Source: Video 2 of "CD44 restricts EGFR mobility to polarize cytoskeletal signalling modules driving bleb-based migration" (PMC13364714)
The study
The authors squeeze human metastatic melanoma cells (A375M2) into a 3 µm high space between non-adhesive (PLL-g-PEG coated) surfaces, where the cells push out blebs, and test what signalling does in bleb shape and cell migration. They sort cells by bleb type: small round transient blebs (under 1 min), multiple elongated blebs, a single elongated bleb lasting under 25 min (dynamic), or one lasting over 25 min (leader bleb).

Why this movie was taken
It is part of the tests of serum and growth factor. Three panels side by side, each a separate field, labelled in the frames: left, Control (FBS), medium with serum; middle, Starvation, serum-free medium (12 h before the experiment); right, +EGF, serum-starved cells given EGF (50 ng/ml). Imaging is phase contrast, with no fluorescent marker. Images were taken every 1 min; the printed clock runs from 0 to 50 min. Scale bar 25 µm.

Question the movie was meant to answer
Do serum and EGF affect the blebs that confined cells make, how long these last, and how the cells move?

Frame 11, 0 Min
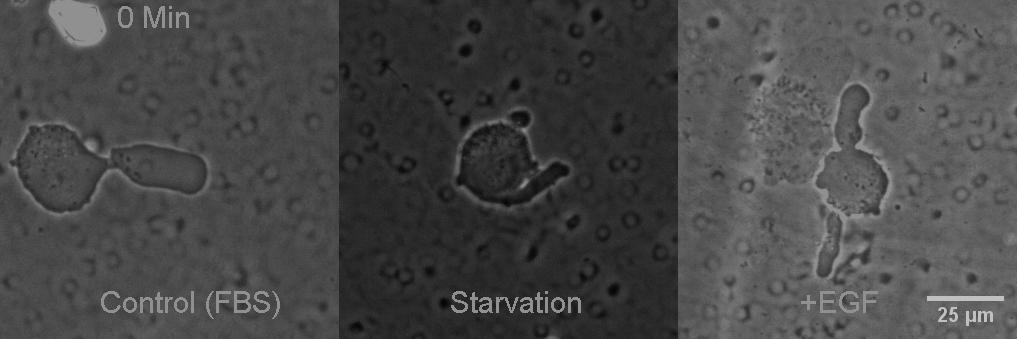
Each of these melanoma cells is a pressurised, flattened body: myosin II pulling on cortical actin raises pressure in the cytoplasm, and where membrane detaches from cortex, or the cortex tears, cytoplasm pushes out a bleb. Normally actin and myosin reassemble under the bare membrane and pull the bleb back within about a minute. In other confined, poorly adherent cells, a bleb can instead persist as a leader bleb, with cortex flowing rearward from its tip toward the neck; friction of that flow against the walls probably drives movement, since the PEG coating denies the cell adhesions. The experiment asks whether serum or EGF signalling sets how long blebs last and whether they drive migration.

At the start, the serum-fed cell is already polarised, its granular body joined by a narrow neck to one broad, smooth-sided bleb nearly as long as the body. The starved cell has stayed mostly round, with one thin elongated bleb lying along its edge and a few small knobs, so starvation has not abolished blebbing. The EGF-treated cell extends two elongated blebs from opposite sides, so it has no single front yet. One frame cannot give lifetimes, so none can yet be called a leader bleb.

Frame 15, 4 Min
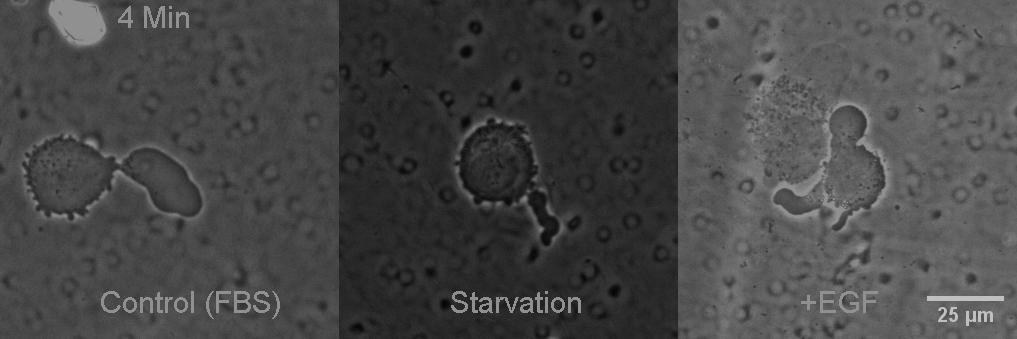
All three cells keep their elongated blebs well beyond the minute typical of a transient bleb, so even without serum the cortex does not simply pull them all back. What differs is how stable each bleb is. The serum-fed cell keeps one broad bleb on a thin neck; the bleb bends sideways, its tip swinging by roughly 10 µm without getting farther ahead. The body meanwhile moves about 3 µm toward it and loses only about 5% of its area, more movement than emptying into the bleb would explain, so the cell has probably begun to translocate. The starved cell's thin bleb swings away from the body, kinks and becomes beaded, probably from uneven cortical contraction along it, while the body stays put.

The EGF-treated cell's upper bleb shortens to a round lobe as its base widens into the body. Its opposite bleb curls and swings aside, and a third, thin one appears nearby by 4 min, so it still has no single front.

Small knobs now stud the bodies of the control and starved cells and roughen the EGF cell's edge, suggesting pressure is also being released at many weak cortical sites, with or without serum.

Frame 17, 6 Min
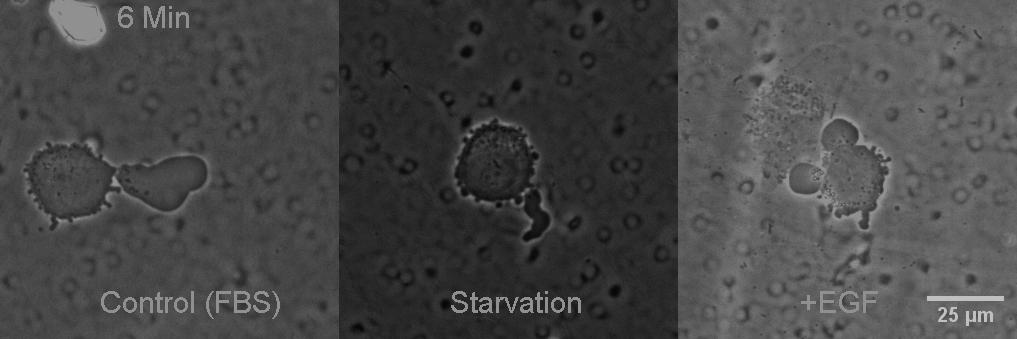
The serum-fed cell still has one dominant bleb, but the growing site within it is shifting. The bleb first lengthens along its existing axis, then the old tip draws back to a bulge while a new lobe swells beside it, turning the front by 6 min. Cortex probably tightened at the old tip and yielded at a weaker neighbouring site, so cytoplasm was redirected within the bleb. Granules sit in the bleb's base next to the neck, and the body moves nearly 2 µm more in these two minutes, so rebuilding the front does not halt the cell's advance.

The EGF-treated cell's side bleb shortens and fattens into a round lobe, so much of its cytoplasm is probably redistributed rather than returned to the body. Its thin bleb shrinks to a stub within a minute and another appears nearby. Two opposing lobes remain, and knobs lengthen on the far edge, so pressure is still shared among several outlets.

The starved cell's bleb only hooks and shortens slightly, and its body stays put.

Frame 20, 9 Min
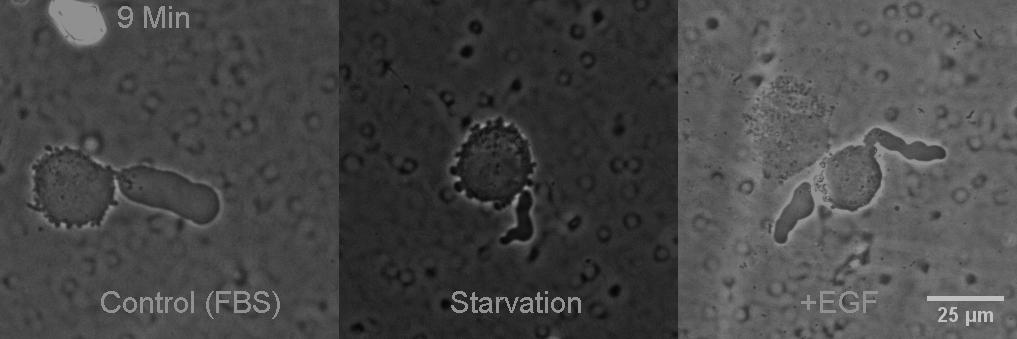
The EGF-treated cell replaces its blebs rather than keeping one. Both round lobes collapse, mostly within two minutes, while two new thin blebs emerge beside them by 7 min and lengthen on opposite sides of the body. As they grow, the body shrinks slightly and loses most of its knobs, so cytoplasm and pressure are probably being channelled into these two outlets. The old lobes probably re-formed a contractile cortex and were squeezed empty, while weaker sites nearby yielded. With two opposed blebs again, the cell has no single front and the body makes no clear advance.

The serum-fed cell instead keeps its bleb and re-aims it: the bleb straightens, then its tip turns to the other side and extends by several micrometres. The body advances nearly 3 µm more, following the bleb obliquely. It has now moved about 7 µm since the start while shrinking by only about 6%, so this is translocation and not just the body emptying into the bleb.

The starved cell's bleb thickens, and its tip hooks sideways, but its body stays put.

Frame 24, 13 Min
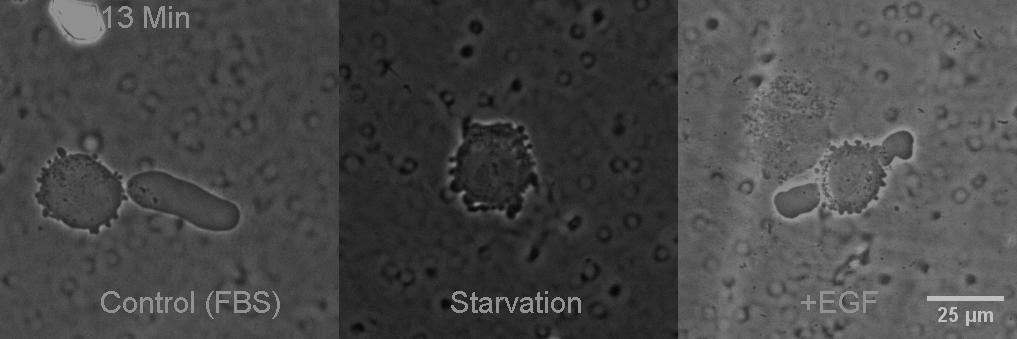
The serum-fed cell keeps migrating while its bleb holds one direction. The bleb becomes a smooth cylinder whose tip advances about 7 µm; the neck and body follow by 2 to 3 µm, no faster than when the bleb was being re-aimed. The tip has therefore outrun the body, and cytoplasm already in the bleb has been drawn into a longer, thinner shape. Steady rearward cortical flow along the bleb, seen in other confined A375 cells (PMC4522647), probably pulls on the body, though phase contrast cannot show that flow.

The starved cell loses its bleb: it shortens and thickens from 11 min and is gone by 13 min, leaving only knobs. It lasted at least 12 minutes, so starvation permitted a persistent bleb, but it never moved the body.

The EGF-treated cell's upper bleb lengthens until 10 min, then both blebs shorten and fatten. Granules enter the upper one's base as it broadens, while the body swells slightly and regains its knobs. This supports shared pressure: cytoplasm squeezed from large blebs probably reopens many small outlets. The body makes no clear advance.

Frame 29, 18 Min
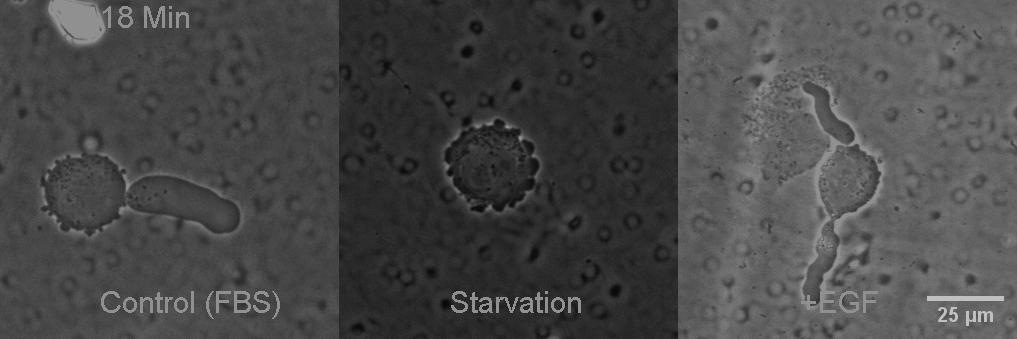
The EGF-treated cell repeats its replacement cycle. As its two old lobes round up and shrink, a new bleb emerges on the lower side by 15 min and a kinked one on the upper side by 16 min. Both lengthen to over 20 µm while the old lobes vanish by 18 min. The upper one drives into the granular patch beside the cell and banks its granules up ahead of the tip, so such a bleb pushes hard enough to shift loose material. The body again loses most of its knobs and tapers toward the necks, supporting competition for shared pressure. Granules pass into the lower bleb's base, showing that its neck still carries cytoplasm. With opposed blebs probably offsetting each other, the body makes no clear advance.

The serum-fed cell keeps its bleb, now at least 18 minutes old, but its migration slows to about half: the tip gains almost nothing and the body creeps just under 2 µm in five minutes. The bleb is straight and stable meanwhile, so neither persistence nor a steady axis ensures steady movement.

The starved cell pushes out one short bleb at 14 min, gone a minute later, then rounds up with broad knobs and stays put. Its cortex still yields, but now probably reseals quickly.

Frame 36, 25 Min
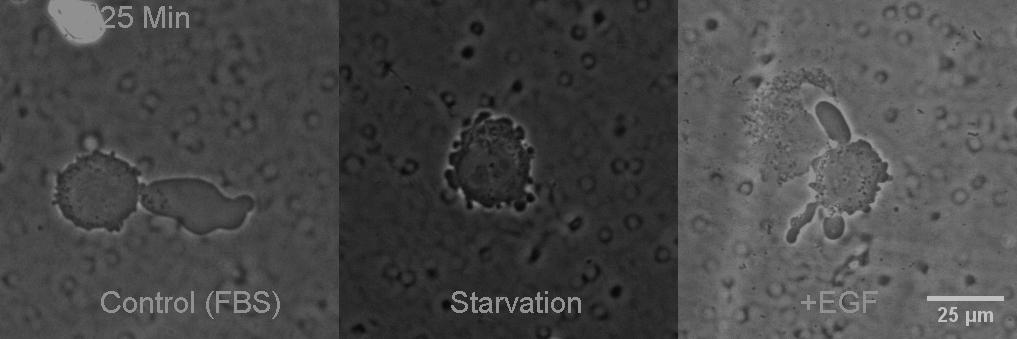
The serum-fed cell picks up speed behind the same bleb, which now qualifies as a leader bleb: it was already present at 0 min and still persists at 25. The body's rear and neck both advance about 4 µm while the body keeps its size, so this is translocation rather than emptying. The bleb straightens by 22 min, then its front broadens and narrows into a side lobe by 25 min, probably because cortex tightened at the old tip and yielded beside it. The front can therefore be rebuilt without losing the bleb.

The EGF-treated cell holds its opposed blebs until about 22 min, then the lower one collapses to a round stub, its neck widening with granules inside. The upper one shortens by about a third, from roughly 27 to 17 µm, mostly in the last two minutes; as it withdraws from the granular patch it leaves a cleared channel of its own shape. The body swells and its knobs return, again consistent with shared pressure, and a new thin bleb emerges beside the stub. The lower bleb stayed elongated for less than 10 minutes.

The starved cell makes another short bleb around 20 min, reduced to a knob within about two minutes, and stays put.

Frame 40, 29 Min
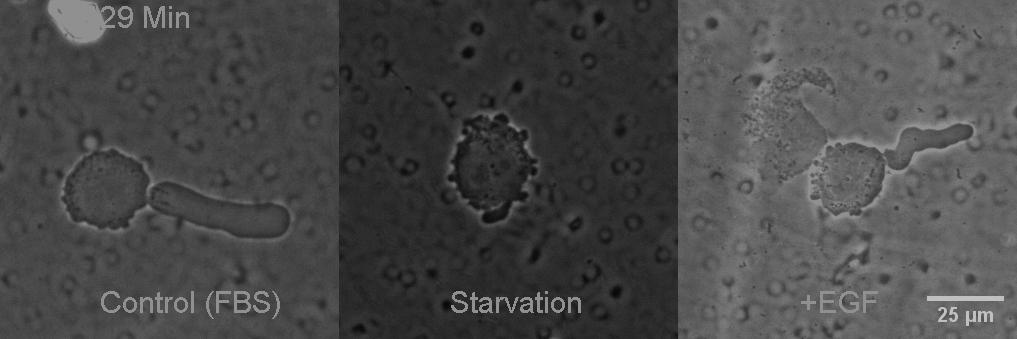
The EGF-treated cell switches from sharing its pressure among several blebs to filling just one, its first clear single front. A new bleb shoots out about 20 µm within a minute from a previously knobbed side of the body. The upper bleb and the two lower ones meanwhile fatten, round up and vanish one after another, the last by 29 min. The survivor lengthens to about 30 µm on a pinched neck while the body shrinks slightly and smooths beside it, supporting the shared-pressure idea. The bleb swings and kinks from minute to minute, probably under uneven cortical tension, and the body has not clearly advanced: a single outlet alone is not yet migration.

The serum-fed cell again rebuilds its leader bleb's front. A side lobe lunges about 10 µm between 27 and 28 min, leaving a smooth cylinder; the body follows steadily by 2 to 3 µm throughout, so its advance does not wait on each lunge of the tip.

The starved cell extends a thin bleb along its edge at 26 min. It roughly halves in length within a minute and folds, but then persists, thickening into a stubby lobe by 29 min, so this cell's outlets are not all pulled back at once. The body stays put.

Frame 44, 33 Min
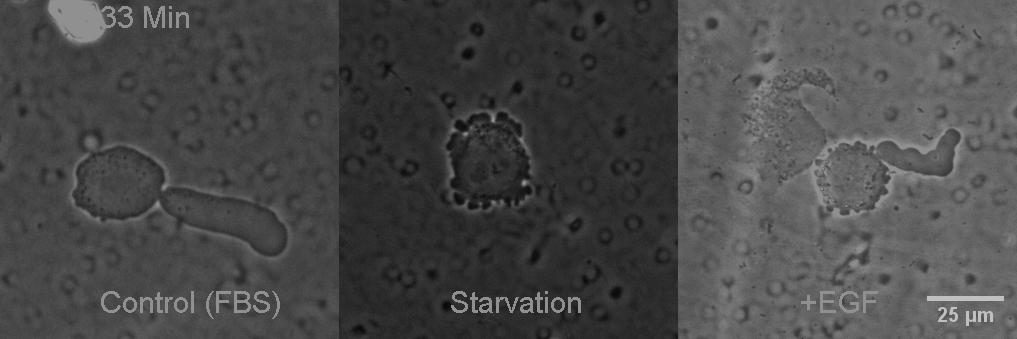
The EGF-treated cell keeps its single outlet but cannot hold it in one direction. The bleb stays on its narrow neck, yet by 31 min its base has swollen into a broad lobe and its far part has swung to the other side; by 33 min the tip has hooked back again. Cortex probably tightens in patches along the bleb, pushing cytoplasm back and forth within it, so any cortical flow would lack a steady axis. Knobs return around the body although this bleb is not collapsing, so large-bleb filling alone does not control them. The body shifts by 1 to 2 µm at most.

The serum-fed cell speeds up: its body tapers toward the neck and smooths, and its rear advances 3 to 4 µm, at about 1 µm per minute. The tip only turns sideways and the bleb shortens slightly, so the body is catching up with its leader bleb.

The starved cell's stubby lobe shrinks to a knob only by 32 min, so that outlet lasted about six minutes. A thin bleb then extends elsewhere at 32 min and is gone a minute later, consistent with rapid cortical resealing there. The body stays put.

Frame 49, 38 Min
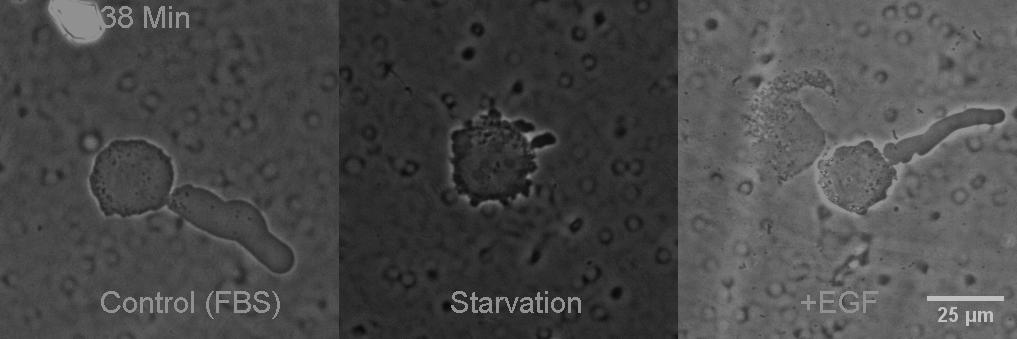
The EGF-treated cell finally aligns its single outlet, straightening the hooked bleb and lengthening it from roughly 30 to 40 µm, with fastest straightening between 33 and 35 min. The body's knobs flatten as the bleb fills, so the shared-pressure idea still holds in part. From 36 to 38 min a side bulge appears progressively closer to the neck, which could be rearward cortical flow carrying it, though one-minute sampling cannot prove it is the same bulge. The body's front edge is drawn out 2 to 3 µm but its rear barely moves, so this is mostly stretching. At about 12 minutes old, the bleb is not yet a leader bleb.

The serum-fed cell keeps migrating: tip, neck and rear all advance by 3 to 6 µm while the body rounds up, and granules sit in the bleb's base. A shoulder swells midway along the bleb by 38 min, probably where cortex yielded.

The starved cell opens outlets at changing sites; the longest, about 15 µm at 36 min, roughly halves within a minute but is still a short lobe at 38 min. Its body stays put.

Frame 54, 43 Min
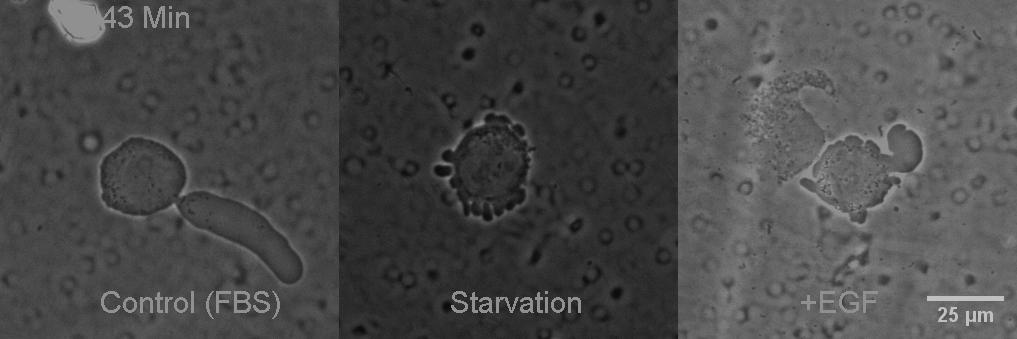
The EGF-treated cell loses its single outlet and returns to sharing pressure. Its bleb shortens from about 40 µm to a curled, rounded lobe under 20 µm long; the tip hooks first, by 39 min, then the bleb thickens and its neck widens from 42 min. Its regrowing cortex is probably contracting and driving some cytoplasm back, since the body swells, its knobs return, and by 43 min a thin bleb and a stub emerge on other sides. This again supports shared pressure. The rear shifts slightly backward, so the earlier drawing-out was stretching, not migration. The bleb is failing at about 17 minutes, short of leader-bleb age.

The serum-fed cell, behind a leader bleb now at least 43 minutes old, keeps moving: tip, neck and rear each advance 3 to 4 µm at nearly constant body size. The shoulder is absorbed, leaving a smooth cylinder.

The starved cell extends a hooked bleb of about 10 µm at 41 min, which roughly halves within a minute. Its body stays put, ringed by rounded knobs.

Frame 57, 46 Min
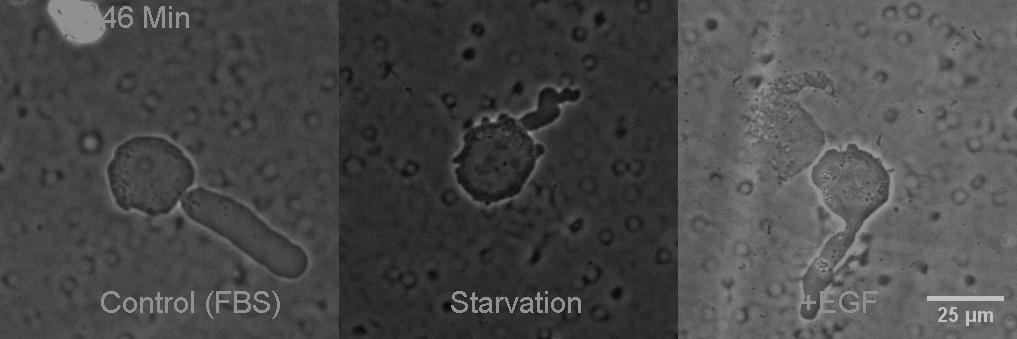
The EGF-treated cell reverses its front within about two minutes. As the old bleb rounds up and disappears by 46 min, about 20 minutes after it formed, a lobe that appeared on the opposite side at 44 min fills to about 25 µm by 45 and nearly 35 µm by 46. The body loses most of its knobs and tapers into the neck, and granules travel through it into mid-bleb, so cytoplasm is streaming out. The old bleb's contracting cortex probably raised pressure until this weaker site yielded. The body's far edge draws in about 3 µm toward the new front, probably in part because the body is emptying into it, so this is not yet clearly migration.

The starved cell now does the same on a smaller scale: a broad lobe at 44 min gives way to a slender bleb of about 24 µm at 45, while the body's knobs flatten, extending the shared-pressure idea to this cell. By 46 min the bleb has shortened, kinked and beaded, probably by uneven contraction. Any body shift is about 2 µm.

The serum-fed cell keeps migrating steadily: its rear advances about 3 µm at nearly constant body size, and its leader bleb straightens.

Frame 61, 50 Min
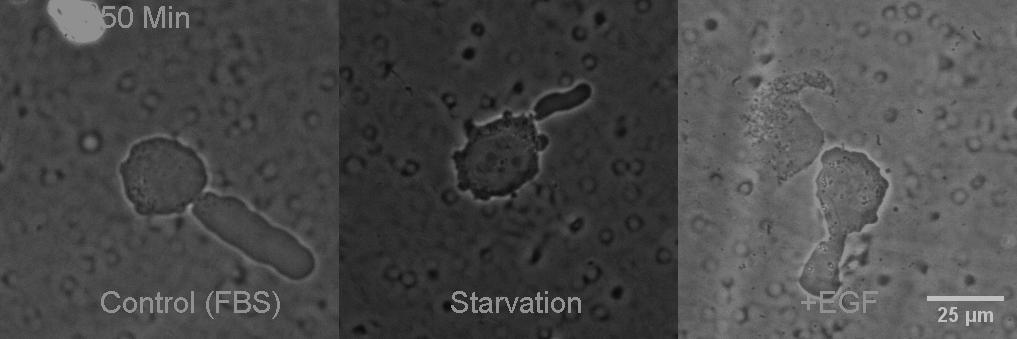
The EGF-treated cell again fails to hold its new front. From 48 min its bleb broadens while the neck widens to about 6 µm, and by 50 min the tip has drawn back roughly 8 µm; the body lengthens toward it and small knobs return, so contracting cortex is probably squeezing cytoplasm back. The body's rear moves by only about 1 µm.

The starved cell smooths its beaded bleb into a cylinder about 20 µm long, so the uneven contraction did not collapse it. At five minutes old it is no older than this cell's longest-lived recent lobes, but it alone has stayed elongated instead of shrinking. The nucleus-bearing body still stays put, and knobs return despite the filled bleb.

The serum-fed cell's rear and neck advance about 4 µm, the tip less, behind a leader bleb at least 50 minutes old. Here EGF went with larger blebs than starvation, but only the serum-fed cell paired a persistent bleb with sustained migration; one cell per condition cannot establish the treatment effect.

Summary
Confined melanoma cells act as pressurised bodies: myosin-driven contraction pushes cytoplasm out where the cortex is weak, and regrowing cortex squeezes it back. Whether an outlet lasts depends on the balance between filling and retraction. In other confined A375 cells, cortical actin flows from the leader bleb's tip to its neck (PMC4522647), and friction of that flow against the walls is thought to move the cell (PMC8253594); this movie cannot show the flow.

The serum-fed cell kept one bleb for all 50 minutes, and its body moved from the start: about 34 µm net, averaging 0.7 µm per minute, at nearly constant body size. It advanced even while the bleb was being re-aimed (0–9 min), was slowest while the bleb was a straight cylinder (13–18, about 0.4 µm per minute), and was fastest late (about 1 µm per minute at 29–38 and 46–50). The starved cell lost its first elongated bleb by 13 min, then opened outlets at changing sites that vanished or shrank to lobes within one to six minutes, until a slender bleb at 45 min survived to the end. The EGF-treated cell cycled through several opposed blebs until about 26 min, filled a single one (to about 40 µm at 38 min), lost it by 46 and filled another on the opposite side. Neither the starved nor the EGF-treated body clearly migrated; each ended within about 3 µm of its start.

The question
The movie answers partly. With serum, one leader bleb outlasted 25 minutes and the body translocated (0, 25, 38, 50 min). Starvation did not abolish blebbing, but after 13 min blebs were mostly small and short-lived and the body stayed put (9, 25, 38, 50 min). EGF went with large elongated blebs, first multiple and then single, none of which reached leader-bleb age (the longest about 20 minutes), and without net migration (9, 25, 38, 50 min). This suggests EGF alone may support bleb growth without fully replacing serum. With one cell per condition, already blebbing at the start, cell-to-cell variation cannot be excluded. That variation is real: in the study's inhibitor movie, a vehicle-treated cell also kept one leader bleb to 50 min, yet its body ended only about 8 µm from where it was at 5 min, so a leader bleb does not guarantee net travel. Many cells and lifetimes are needed.

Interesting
Large blebs and body knobs often alternate, most clearly in the EGF-treated cell (9, 25 min). Outlets may compete for shared pressure or membrane. I am moderately confident, since knobs sometimes returned while a bleb stayed full (33, 50 min). Laser-ablating cortex during bleb growth, while imaging membrane and measuring volume, would test it.

The serum-fed cell rebuilds its bleb tip without losing the bleb or stopping (6, 25, 28 min). Local cortical yielding may steer a leader bleb independently of its lifetime and of the body's speed. The shape change is clear, the mechanism a guess. Faster imaging of labelled actin, myosin and membrane would test it.

The EGF-treated cell's upper bleb drives into a granular patch beside it, probably a dead cell's remnant, banks the granules ahead of its tip (16–18 min) and leaves a channel of its own shape when it withdraws (25–28 min). That blebs can push loose material aside is clear. Whether the patch also obstructs or anchors the body, confounding this panel, is a low-confidence guess. Comparing isolated EGF-treated cells with ones touching debris or beads would test it.

